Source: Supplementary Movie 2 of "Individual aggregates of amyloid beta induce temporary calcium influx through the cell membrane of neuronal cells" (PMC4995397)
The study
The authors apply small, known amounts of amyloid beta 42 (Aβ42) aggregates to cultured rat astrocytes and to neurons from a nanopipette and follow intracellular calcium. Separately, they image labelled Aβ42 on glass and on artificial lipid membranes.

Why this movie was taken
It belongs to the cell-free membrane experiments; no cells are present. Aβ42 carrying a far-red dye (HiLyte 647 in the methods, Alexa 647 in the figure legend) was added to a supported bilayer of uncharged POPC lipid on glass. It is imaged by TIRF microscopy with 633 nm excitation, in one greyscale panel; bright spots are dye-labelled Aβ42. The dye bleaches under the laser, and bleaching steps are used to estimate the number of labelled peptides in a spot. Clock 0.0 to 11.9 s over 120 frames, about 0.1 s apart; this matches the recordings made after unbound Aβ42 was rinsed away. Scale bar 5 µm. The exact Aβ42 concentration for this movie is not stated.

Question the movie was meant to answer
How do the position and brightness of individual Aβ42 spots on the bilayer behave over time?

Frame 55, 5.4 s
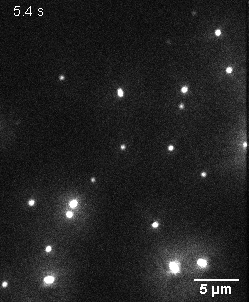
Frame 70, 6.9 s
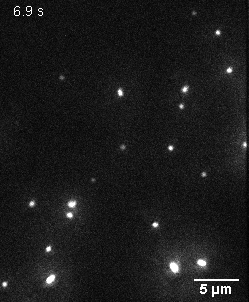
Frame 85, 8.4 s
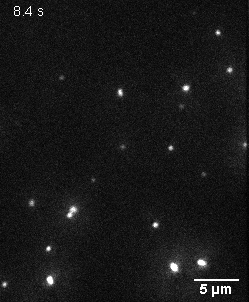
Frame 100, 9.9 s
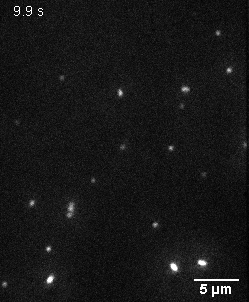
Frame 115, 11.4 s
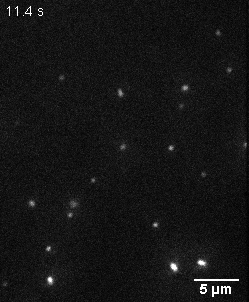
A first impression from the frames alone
The tethered aggregate relaxes too slowly for a particle waving freely in water. Frames: the earlier tracking gives a typical displacement of 0.28 µm after 0.1 s and a plateau near 0.4 µm after about 0.5 s. Inference: this corresponds to an apparent short-time diffusion of a few tenths of a µm²/s, some tens of times slower than the solution visitors and below the quoted lipid value. A particle on a slack tether in water, moving at the visitors' rate, would explore a 0.4 µm area within one frame and show the full plateau already at 0.1 s. The remaining frame-to-frame memory suggests drag from contact with the bilayer, several weak contacts, or a very large aggregate. It therefore helps choose between 'tether in water' and 'membrane-dragged but confined'.

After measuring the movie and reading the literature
Amyloid speck's slow wobble has an empty middle
One of six tracked amyloid-beta specks on an artificial membrane wobbles with a memory of a few tenths of a second, because it spends its time at two ends of a small area with an almost empty middle; whether it hops between two resting places or is dragged around a curved path cannot be decided at ten frames per second.

The first reader saw that the upper member of the brightest pair moves 0.28 µm in one frame and reaches its full range only after about 0.5 s, and read the memory as drag, several weak contacts, or a very large aggregate. The numbers hold: 0.27 µm at 0.1 s and a plateau of about 0.40-0.44 µm, well above fit error, jitter and the partner's wobble.

What the summary number hides is the shape of the territory. Memory lies along one axis (lag-1 0.72 in y, 0.18 in x). Along it the particle is at one of two ends 0.5 µm apart in 57 of 66 frames and between them in 9, with ten switches. Within an end, memory is small: 0.15, interval -0.07 to 0.37, or 0.27 without fitting. A filled harmonic well or reflecting box with uniform drag gave this combination in 0 of 400 runs each. An injected cloud beside a partner did not split into two.

I cannot go on to say that drag is absent. A barrier-free path along an open arc of radius about 0.3 µm, with roughly 1 µm²/s diffusion, matches all eight statistics in 16% of runs at best; a two-position hopper in 24%. Blur leans towards hopping but depends on the assumed spot size. The route between ends leans towards the arc: 7 of 9 intermediate frames lie on the left, none in the centre. Both models predict more intermediates than are seen.

The diffusion value is also open. Corrected for the 100 ms exposure, it is 0.8-2.6 µm²/s, or 0.2-0.8 if some width is defocus, so 'below lipid' is not secured, nor is 'tens of times slower' than visitors, whose steps vary widely.

So 'partly supported': the slow memory is real and a featureless fast-waving tether does not fit, but the choice between drag and contacts is untested. It is one particle. Five other tracked spots, including the partner, are single-peaked, and one of them is slow with one peak. There is no second bilayer movie.

The paper reports only that most spots stay put; Fig. 8B shows this pair without comment. The nearest opened paper, PMC11287755, describes tethered biosensor particles switching between free and extra-bonded states. New here is only the single Aβ42 example. Exposures of 1-5 ms on many wobblers would separate arc from hop.

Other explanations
1) Drag in a filled harmonic well: predicts one peak and within-state y memory 0.43; 0/400. About 4%.
2) Drag in a hard-edged corral: this bimodality in 0.5% of runs, joint 0/400; its within-state memory alone (0.29) is compatible with the data (p 0.14). About 4%.
3) Drag along an open arc: not excluded. About 38%. This keeps the reader's drag idea alive, in a different geometry.
4) Freely turning isotropic rotor: 0/2000; rejected.
5) Fit artefact from the partner: injection and fit-free centroid argue against. About 3%.
6) Two fixed aggregates blinking alternately: x varies by 1.2-2.0 px² inside each position, against about 0.01-0.02 for stationary spots, so fixed emitters do not fit; no explicit blinking model was run.
7) Blur: blur-corrected within-state diffusion is about 0.8-2.6 µm²/s, or 0.2-0.8 if part of the width is defocus. So 'slower than lipid' and 'tens of times slower' are not secured.

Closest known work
Nearest, PMC11287755 (opened): particles on a surface tether switch between free and extra-bonded states, with motion patterns from disc-like to restricted. Same: tethered motion with reversible or nonspecific contacts. Differs: engineered antibody bonds, no amyloid, no bilayer.
PMC4176382 (opened): DNA-tethered beads analysed with hidden Markov models; second-scale sticking events. Same: discrete states within tethered motion. Differs: DNA looping.
PMC8517973 (opened): POPC vesicles tethered to a supported bilayer; diffusion set by tether number and size (tether 2.5 µm²/s). Differs: freely mobile.
PMC3828148 (opened): modelled SV40 binding many receptors on bilayers. PMC12038830 (opened): bound and unbound particle states.
No tracked Aβ case found in searches. PMC8336786 seen only as a listing. Left as new: one Aβ42 aggregate with a two-ended territory on a POPC bilayer.

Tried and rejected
Rejected as causes: stage jitter, saturation (clipped refit; late frames agree), overlap with partner, isotropic rotor.
Went against my first reading: barrier-free arc diffusion fits nearly as well as hopping, so 'drag is not needed' was too strong. The fit-free within-state memory is higher (0.27), and the bootstrap interval reaches 0.37. One of two other strongly blurred wobblers' neighbours, spot (279, 49), keeps lag-1 0.44-0.49 with one peak, so slow single-well motion does occur in this movie.
Both models overpredict intermediate frames (arc 13-16%, hop 12-14%, observed 6%).
Weak or unusable: far state dimmer by 0.17±0.07 log units, uncorrected for autocorrelation; coupling to partner -0.08 in x, 0.25 in y; frames 22-54 saturated and ambiguous; solution visitors step 0.8-4.2 µm per frame with some poor, defocused fits, so no single comparison rate.

